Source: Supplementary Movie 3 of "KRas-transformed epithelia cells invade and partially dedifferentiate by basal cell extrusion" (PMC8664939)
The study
The authors use the transparent skin of living zebrafish embryos as a model of a simple epithelium. They express the oncogene KRasV12, or the control membrane marker EGFP-CAAX, in scattered cells of the outer epidermal layer (periderm) from the krt4 promoter, and follow what the cells do.

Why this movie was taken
The text cites Movies 1-3 together, with a figure comparing control and KRasV12 embryos; the caption does not say which condition this one shows. In that figure, periderm cells carry Lifeact-EGFP (green, labels filamentous actin) and some also express EGFP-CAAX or EGFP tethered to KRasV12, so both labels would be green and colour alone would not separate them. One small green panel, 176 by 172 pixels, 103 frames, probably confocal. Embryos were anaesthetised and filmed at about 28 °C, typically every 3-7 min overnight; this movie's interval, age and scale are not given. No clock or scale bar is visible in the frames shown.

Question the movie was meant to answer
What happens over time to individual cells of the outer layer and their actin, and do any leave the layer, and in which direction?

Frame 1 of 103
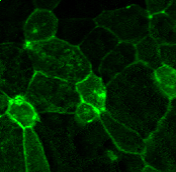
The periderm, the outermost layer of the zebrafish embryo's skin, is a one-cell-thick sheet of flat cells sealed edge to edge above a basal layer. In such epithelia, cortical actin and myosin brace the junctions, and an unwanted cell is normally squeezed out apically while its neighbours close the gap. Oncogenic KRas could change whether a cell leaves, or send it basally into the tissue, and the movie lets us follow that. Which condition this is remains unknown.

At the start the sheet looks continuous. Broad polygonal cells share thin, bright borders, consistent with Lifeact-labelled junctional actin, though a membrane-tethered EGFP could add to it. Fine specks and short ridges cover one large cell, probably the actin of immature microridges on its apical surface. Several smaller cells stand out: a rounded one beside that large cell, a compact, strongly outlined one with a knot of signal at its edge, and a tiny one wedged against a brighter neighbour. Their small outlines and strong cortex could mean contraction or early extrusion, but might also reflect naturally small cells or higher reporter expression. Dark areas may hold weakly expressing cells rather than gaps. No cell can yet be said to be leaving, and a single view cannot show direction.

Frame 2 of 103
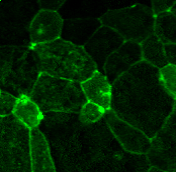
The sheet holds its arrangement while actin at a few cell edges shifts. Every traceable cell keeps its neighbours and roughly its area, and the field slides as one, so this is drift of the embryo rather than cells migrating. No cell leaves.

The clearest differences are local. The tiny wedged cell's contact with its brighter neighbour, already strong, now ends in a compact knob. That neighbour's broad patch has become a short bar reaching its border, and the compact, strongly outlined cell has a brighter spot on one flank besides its existing knot. If this is Lifeact, actin is probably being assembled and gathered at cell corners, where junctions meet and tension tends to concentrate. Such foci could precede contraction or be ordinary cortical turnover, and a slight focus change could also brighten them. The specks on the large cell have rearranged without lengthening, as expected of short-lived apical actin protrusions. One interval cannot show a trend.

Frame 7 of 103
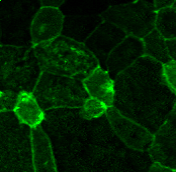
The small, bright cells are reorganising their cortical actin while the sheet stays sealed, and no cell leaves. In the compact cell, signal once held in two knots spreads along more of the edge, until a thick, uneven band lines much of its perimeter. If this is Lifeact, the cortex is probably being rebuilt all round, perhaps under actomyosin tension, but the cell keeps its neighbours and does not clearly shrink.

The tiny wedged cell behaves differently. The knob at its contact with the brighter neighbour swells, then thins, while its straight contact bows outward and the cell becomes rounder. It may be pulling into a dome, though its area hardly changes. The neighbour's bar fans out into a patch again, so these foci look like labile actin pools rather than steadily growing ones.

On the large cell, specks resolve into brighter short ridges, possibly microridge assembly. Its junctions dim meanwhile, so a slightly more apical focus could explain both.

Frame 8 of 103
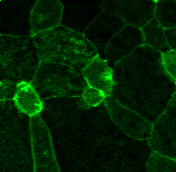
The compact cell's cortex is gathering into discrete clusters rather than thickening evenly. The broad band of the last note now looks like a thinner rim with dense foci at one end and on both flanks, and from the flank foci short prongs point inward over a dimmer centre. If this is Lifeact, the prongs could be actin bundles anchored at the junction or folds thrown up where the cell edge is under tension. A membrane-tethered label would favour folds, and sharper focus could exaggerate the contrast.

The bright neighbour of the tiny cell has similar short bars running inward from its far border, while the tiny cell keeps its rounded outline and its thick focus at their shared corner. This favours edge-anchored structures in the strongly labelled cells, though not necessarily extrusion: neither the compact nor the tiny cell clearly shrinks, and both keep their neighbours. The whole sheet shifts together, so this is embryo drift, and no cell leaves.

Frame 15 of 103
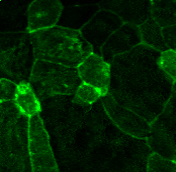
The small bright cells keep turning over their edge actin, and the foci move between sites rather than building steadily toward extrusion. The bright neighbour gradually loses the patch and inward bars on its far border, and its outline becomes a smoother polygon. At its corner with the tiny cell, the focus breaks up, shrinks and then regrows into a thick knob beside a small loop. If this is Lifeact, actin may be disassembling at one edge and assembling at a loaded corner; the loop could be a membrane fold or bleb.

The tiny cell changes from round to more angular, and a dim skirt becomes clearer outside its bright rim. The rim may therefore mark only part of a larger cell, which weakens the doming idea. The compact cell loses its prongs, gathers signal into a ring-like cluster at one end and narrows slightly.

Junctions elsewhere sharpen, including the large cell's lower border, so a focus shift may contribute. No cell leaves.

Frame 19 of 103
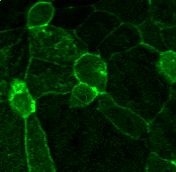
The rounded cell bordering the large speckled cell contracts abruptly, the first clear change in cell size. It holds a broad outline and a central focus until the last step, then is suddenly much smaller and nearly circular, with a brighter continuous rim and no central focus. If this is Lifeact, a cortical actomyosin ring is probably tightening as the cell rounds up. That could begin extrusion or precede division. Its corner with the large cell persists and no gap opens, so neighbours have probably filled the vacated area. It is still in the sheet, and direction cannot be judged.

The tiny cell's bright neighbour also rounds, more gradually, smoothing the corners facing the large cells while keeping its far-border focus. The loop at its corner with the tiny cell disappears early, so it was transient. The compact cell keeps a thick flank focus, now seen close to where a bowed junction meets it, perhaps a site under tension.

A focal shift could exaggerate the rounding, but the first cell's contraction far exceeds earlier fluctuations.

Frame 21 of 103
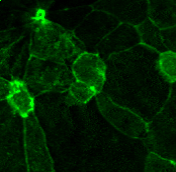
The rounded cell beside the large speckled cell is closing down to a point, and extrusion is now the best explanation. Its outline shrinks sharply in each of two successive steps, to roughly a third of its area and then to a small, intense ring with a pinhole centre. No furrow or pair of daughters appears, which weakens the division idea. If this is Lifeact, an actomyosin ring is probably constricting like a purse string; whether the actin belongs to the cell or its neighbours cannot be resolved.

The neighbours close in without a visible gap. The large cell's broad contact with it narrows to an apex, and a focus just inside that edge brightens and merges with the ring's base, perhaps a pulling site. Faint haze around the ring could be cell body outside the focal plane, so departure and its direction remain unproven.

The compact cell's rim also becomes brighter and more continuous, but its size holds.

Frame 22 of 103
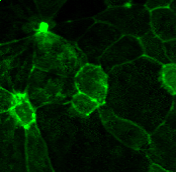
The constricting cell finishes closing: the pinhole in its ring fills and the ring becomes a solid, intense knot, little smaller than before. If this is Lifeact, the purse string has probably shut its apical opening, as in the last stage of cell removal. The neighbours now meet around this point like a rosette. A junction running away from the knot stands out more clearly, and the large cell's apex brightens into a fan beneath it, suggesting actin drawn toward a site under tension. A faint halo persists, possibly cell body above or below the plane. Apical closure would fit a cell left beneath the sheet, but a cell shed outward can also leave a closed actin scar, so direction stays open.

The tiny cell loses the thick knob at its corner with the bright neighbour, and their contact straightens into a thinner line, again showing labile actin. The compact cell's rim resolves into discrete foci at its corners and flank, without clear shrinkage.

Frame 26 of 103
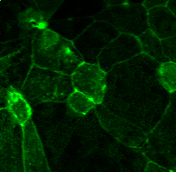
The closed purse string is being remodelled. Its knot stays solid at first, then becomes lopsided and drawn out, ending as a bright knob with a short forked tail pointing away from the large cell. The dim halo meanwhile grows into a lobed patch on the tail side, perhaps the extruding cell's body slightly out of plane, or blebs shed from it. On the other side, the fan in the large cell's apex resolves into a rounded, outlined patch. It could be part of the leaving cell under or inside its neighbour, or the large cell's own cortex domed up, so direction remains open.

A separate focus in the large cell condenses into a bright spot. Around it the junctions sharpen and straighten, which fits neighbours pulling taut, though a focal shift could contribute: the lens-shaped cell's upper border fades as well.

The compact cell becomes a smoother oval, its flank focus spreading into a thick band, without clear constriction.

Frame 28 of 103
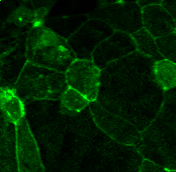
The closed purse string is being taken apart, while the material around it spreads out. The forked tail first breaks from the knob, then is gone except for a separate bright spot, leaving a smaller, compact knot. If this is Lifeact, the contractile actin is probably disassembling now that the opening is shut. Beyond the knot, the halo resolves into two rounded lobes, and the outlined patch in the large cell's apex widens and blurs. Signal therefore fans out on several sides of one closure point. That could be the leaving cell's body spreading beneath its neighbours, which would fit basal exit, but blebs or fragments lying on top, or the neighbours' own cortex, would look similar in one plane.

The large cell's separate focus loosens into smaller spots along its border, so any pulling there is not building. The lens-shaped cell's upper border returns, so its earlier fading was probably focal. The compact and tiny cells keep their size and neighbours.

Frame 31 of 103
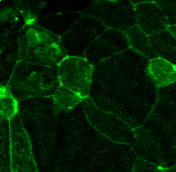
The material beside the closed purse string is resolving into discrete rounded bodies. Inside the large cell's apex, the diffuse patch first shows two curved outlines side by side, then one crisp ring, and finally two lobes meeting at a bright interface. Such smooth contours favour membrane-bounded pieces over the large cell's own cortex, which I had kept open. They could be the leaving cell breaking into fragments or blebbing, beneath or perhaps inside its neighbour, though pieces lying on top remain possible. On the opposite side, the lobe next to the knot is lost in the last step, by dispersal or by leaving the focal plane. The knot stays compact, so its dismantling has slowed.

The tiny cell loses most of its inner rim and fills more evenly out to its skirt, supporting the idea that the rim marked only part of it. Its contact with the bright neighbour persists, with a focus at their shared corner. In the cell below the large one, specks briefly join into short, curved strands, probably apical actin rearranging. No second cell closes down.

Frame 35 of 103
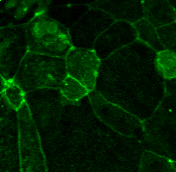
The extruded cell's remains persist as membrane-bounded bodies while the closure site becomes an ordinary junction. In the large cell's apex, two smooth rings appear, one drops from view, both return crisply, then one blurs. Bodies shifting through the focal plane fit this better than continuing fragmentation; they may be blebs, apoptotic fragments or vesicles engulfed by the large cell, but this plane cannot say whether they lie above, inside or below it. Lobes also reappear beyond the knot, so the earlier loss there was probably focal. The knot flattens into a short bar along the junction, as expected if purse-string actin is being redistributed.

The compact cell changes more than before: its face loses about 40% of its signal within two frames, and its thick bands give way to a thinner rim with corner foci, though its outline is only about a tenth smaller than at frame 26. The surface of the cell beside it does not dim in step, so apical actin or the cell body may be leaving this plane, with a local tilt of focus still possible. The tiny cell regains a sharp rim inside its dim skirt, and its corner knob disappears, leaving a thin contact. No second cell leaves.

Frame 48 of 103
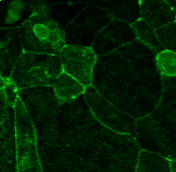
The extruded cell's remains persist on both sides of its closure, while the compact cell begins a slow apical narrowing. In the large cell's apex, the paired rings give way to one rounded body that blurs, sharpens and ends as a smooth, strongly outlined, filled, vesicle-like structure beside smaller round outlines. Beyond the closure, a two-lobed body also stays together. Such persistence fits retained fragments, perhaps engulfed or lying beneath the apical surface, but this plane cannot exclude some resting on top. The closure-site bar thins further, probably as purse-string actin disassembles.

The compact cell's clear centre narrows by roughly a third, and its outlined area falls by about a fifth, while its length roughly holds and its foci concentrate at the ends. This resembles squeezing between neighbours or a gradual apical constriction, without the first cell's abrupt rounding and bright ring.

The tiny cell does the opposite: its rim spreads across much of the skirt and becomes angular, as if its apical surface were expanding. In the cell below the large one, specks gather into a curved band, possibly apical actin or an internal body's outline. No second cell has left.

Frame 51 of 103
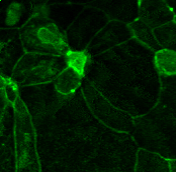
A second cell, the tiny cell's bright neighbour, begins an abrupt apical constriction. It holds its size for one interval, then shrinks to somewhat over half its area and next to about a third. Its rim brightens first, then signal fills its face. If this is Lifeact, actomyosin is probably tightening at the junctions and across the apical cortex, although crowding the same membrane and actin into less area would also brighten it. Unlike the first cell, this one stays angular, with strong foci at its corners, as if its neighbours resist the pull.

Those neighbours stretch inward without a visible gap. Their shared contact shortens as the tiny cell rounds, and the retained body in the large cell's apex becomes drawn out toward the contracting corner, possibly deformed by the pull. A faint halo beside the constricting cell may be cell body outside the plane. This resembles early extrusion, but it has not closed, and direction remains unresolved. The compact cell shows no comparable collapse.

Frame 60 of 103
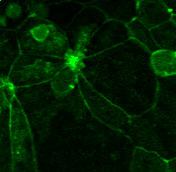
The second cell completes its apical closure, so removal from the surface layer is now the best reading. Its angular face first fills with intense signal, then by frame 55 has rounded into a compact disc with a pinhole. If this is Lifeact, actomyosin has probably drawn the apex shut, and the neighbours' junctions converge on it as a rosette without a visible gap. The disc then loosens into a dimmer, ruffled knot with short projections, perhaps actin disassembling or surplus apical membrane folding as tension falls.

As closure finishes, a granular plume emerges on the far side from the tiny cell and lengthens among the neighbours. It is probably the cell's body displaced out of the apical plane. Spreading beneath the sheet would fit basal exit, but material lying on top remains possible.

The compact cell keeps constricting too, but slowly: its outlined area falls by more than a third over these nine frames, while foci cluster at the end farthest from the narrow cell. The retained body in the large cell's apex blurs and returns as a crisp ring, later faceted, again suggesting an intact body crossing the focal plane. The tiny cell stays in the sheet, though its rim fades.

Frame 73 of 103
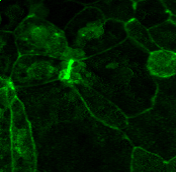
A third cell closes down: the tiny cell beside the second closure site. It keeps its size and dim rim at first, with a persistent corner focus; at frame 65 its rim brightens and smooths, one frame later it is a small, intense ring of about a third of that area, and by frame 68 it is a solid knob, which then loosens into ruffles. If this is Lifeact, the same purse-string sequence has repeated. A thick bar now joins the two closure points, probably actin concentrated where the remnants and converging neighbours meet, and no gap opens.

The compact cell has meanwhile shrunk to a dim sliver. Its foci merge into one bright bar at the end where several borders meet, so its apex is probably closing far more slowly than the other three.

The second cell's plume separates from its knot and gathers into a granular cluster farther away, briefly containing small rings. Lobes spread around the closures, and a faint new patch moves outward across an adjacent cell's area. This looks like fragmentation and dispersal, perhaps beneath the sheet, but one plane cannot exclude material above it. The older retained body still blurs and sharpens as a ring, probably crossing focus.

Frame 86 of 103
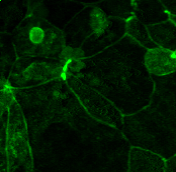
The compact cell, narrowing since about frame 35, probably completes its closure, making a fourth removal. Around frames 77-79 the bright bar at its end flares into a star on which the surrounding borders converge, and the last trace of the cell's rim and clear centre is lost; a granular patch stays between the star and the tip of the narrow cell. If this is Lifeact, the final constriction has drawn the junctions to a point, but part of the cell lies outside the view, so completion is not fully seen.

At the third closure, the ruffles and small rings clear. The bar joining the two closure points thins and pinches into two unequal segments, as expected if purse-string actin is being dismantled once neighbours have sealed.

The second cell's granular cluster moves farther away, briefly puts out irregular projections, then becomes a compact oval over a neighbour's border, exposing a thin junction behind it. Crossing a cell boundary suggests it lies outside the junctional plane. It could be a motile cell body, debris pushed along, or remains carried by a phagocyte; above or below is unresolved. The retained body in the large cell repeatedly sharpens into a smooth, filled vesicle, so it is intact rather than fragmenting.

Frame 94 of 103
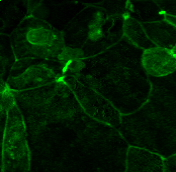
The closure scar is drawn out into two bright foci joined by a thin, dim link, and no further cell closes. The lower part of the bar, where the tiny cell shut, first swells, then throws out small loops, and finally flattens into a patch in line with the junctions meeting there. If this is Lifeact, leftover purse-string actin is probably being redistributed into a new contact between the neighbours; the loops may be surplus membrane folding.

The second cell's cluster pinches into two lobes joined by a narrow neck, while a curled, thin strand appears beside it, suggesting continued breakup or deformation.

The retained body stays a round, filled disc when in focus, then appears as a wider, dimmer, elongated outline. It may have deformed or merged with the small ring beside it, or a different level is in focus. In the lens-shaped cell, a curved internal outline sharpens, possibly another body or apical folds. The star where the compact cell closed persists above its granular patch without reopening, and the direction of exit stays unresolved.

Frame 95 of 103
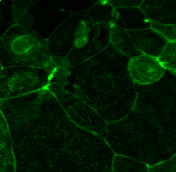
The closure scar is being built into an ordinary junction. The tiny cell's remnant sharpens from a patch into a compact three-way vertex, with junctions running straight out of it. The thin link to the upper segment persists, and that segment's signal gathers into a bead at its lower end. The two sites therefore probably share one contact, along which leftover actin is shifting if this is Lifeact.

The lobes around the closure blur into one ragged-edged sheet, and the lens-shaped cell's curved outline gives way to a granular patch. Both changes came in one interval alongside a large drift of the embryo, so a different level in focus is likely. The retained body again looks compact and round, with a bright edge and a faint side lobe, which argues against lasting elongation or merger. The second cell's cluster keeps its two lobes without splitting. No further cell closes, and exit direction stays unresolved.

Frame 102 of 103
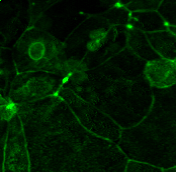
The neighbours are turning the closure scar into a real cell-cell contact, and that contact is now growing. The link between the tiny cell's three-way vertex and the bead in the upper segment lengthens step by step by nearly half, while the vertex and bead stay compact. Such steady growth resembles a rosette resolving, in which neighbours gain contact as tension eases; if this is Lifeact, residual actin remains mainly at the ends.

The retained body blurs, then resolves into a smooth, hollow ring. It looked filled before, so the rim probably carries most of the signal, as in an intact membrane-bounded body. The second cell's cluster rearranges into two lobes pressed along a bright seam without separating.

At the last step, drift brings the compact cell's closure site back into view. It is a single intense knot with a granular halo, on which long cell edges converge, including the straight border running from the tiny cell's vertex. No outline of the compact cell remains, which strengthens the view that it has left the surface layer. Exit direction remains unresolved.

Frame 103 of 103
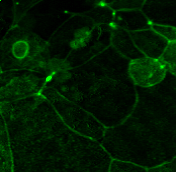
The sheet ends the movie sealed, with the neighbours' new contact still in place. Any change in the link between the tiny cell's three-way vertex and the bead is too small to tell over one interval, so whether its growth has stopped is unknown. If this is Lifeact, residual actin is still concentrated at the ends. The retained body keeps its smooth, hollow ring and size, again suggesting an intact membrane-bounded body, while the seam in the second cell's cluster softens into granules, perhaps only a focus change.

Drift carries the compact cell's closure knot out of view again and shows more of a rounded, strongly labelled cell with edge foci and short surface ridges. That cell does not shrink, so its shape alone does not mean extrusion.

Overall, three followed cells constricted abruptly and a fourth, the compact cell, slowly; all lost their place in the surface layer without a visible gap, though the fourth closure was partly outside the view. Remains lingering beside the closures, rather than washing away, probably favour basal exit, but without a side view the direction is unproven.

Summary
The periderm stays sealed by remodelling its junctions as cells leave. Four strongly labelled cells lose their apical area, three abruptly and one slowly. If the signal is mainly Lifeact, actomyosin probably closes each apex like a purse string, although crowded membrane would also brighten. The first cell contracts at frame 19 and is a solid knob by frame 22. The second holds its size to frame 49, falls to about 60% of its area by frame 50 and is a closed disc by frame 55. The adjacent tiny cell brightens and smooths at frame 65, shrinks to about a third in one frame and is solid by frame 68. The compact cell instead narrows from about frame 35 and becomes a star-shaped knot around frames 77-79, partly outside the view. Neighbours converge without a visible gap. The second and third closure points, joined by a thick bar at frame 73, become a thin junction that lengthens by nearly half from frame 95 to 102. Rounded bodies and a granular cluster remain until frame 103. The interval is not given; at the study's typical 3-7 min, the movie would span roughly 5-12 h and each abrupt closure about 10-40 min, against hours for the slow one.

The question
Partly answered. Four cells lose their place in the outer layer: frames 19-22, 49-55, 65-68 and, less completely seen, 35-79. Their cortical signal becomes a tight ring, bar or knot; at the second and third closures, which stay in view, it then disperses into neighbours' contacts (frames 73-103). Direction is not shown. Apical closure to a point, with material that lingers and crosses cell borders (frames 31, 73 and 103), probably favours basal exit. In the study's Movie 2, by contrast, a cell rounds into a large bright ball that disappears between two frames, leaving clean converging junctions, as expected of shedding outward; in Movie 1 no cell obviously leaves. Basal exit of KRasV12 cells from zebrafish skin, with the apical membrane pinched off and most invaded cells dying, is reported by the same group (PMC9618776), and would fit the knots and fragments here. A cell can also split into apical and basal parts, as Src-transformed cells do in the early zebrafish embryo (PMC6224566). A single plane cannot separate material below, inside or above the sheet, and the movie does not identify its condition. A rounded, strongly labelled cell stays throughout, so label and roundness alone do not predict exit.

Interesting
1. The tiny cell closes soon after its bright neighbour, within a few frames, whereas the compact cell takes about 40 frames. Loss of one cell may load or signal to the next, or all may share high transgene expression. The order and speeds are clear, causality uncertain. Laser-ablate one labelled cell and measure how often, and how fast, its labelled or unlabelled neighbours leave.

2. A smooth body persists within the large cell's outline from about frame 31 to 103, and a two-lobed one lingers beyond the first closure to about frame 60. They could be engulfed fragments or a surviving body beneath the sheet. I am confident that something persists, moderately that it came from the first cell, and unsure where it lies. Photoconvert the cell before exit, then take z-stacks with neighbour-membrane, lysosome and caspase markers.

3. The second cell's granular cluster travels across a neighbour's border and changes shape. It may crawl, be pushed, or be carried by a phagocyte. Movement is clear, mechanism speculative. Image it with macrophage and nuclear markers, and repeat after macrophage depletion.

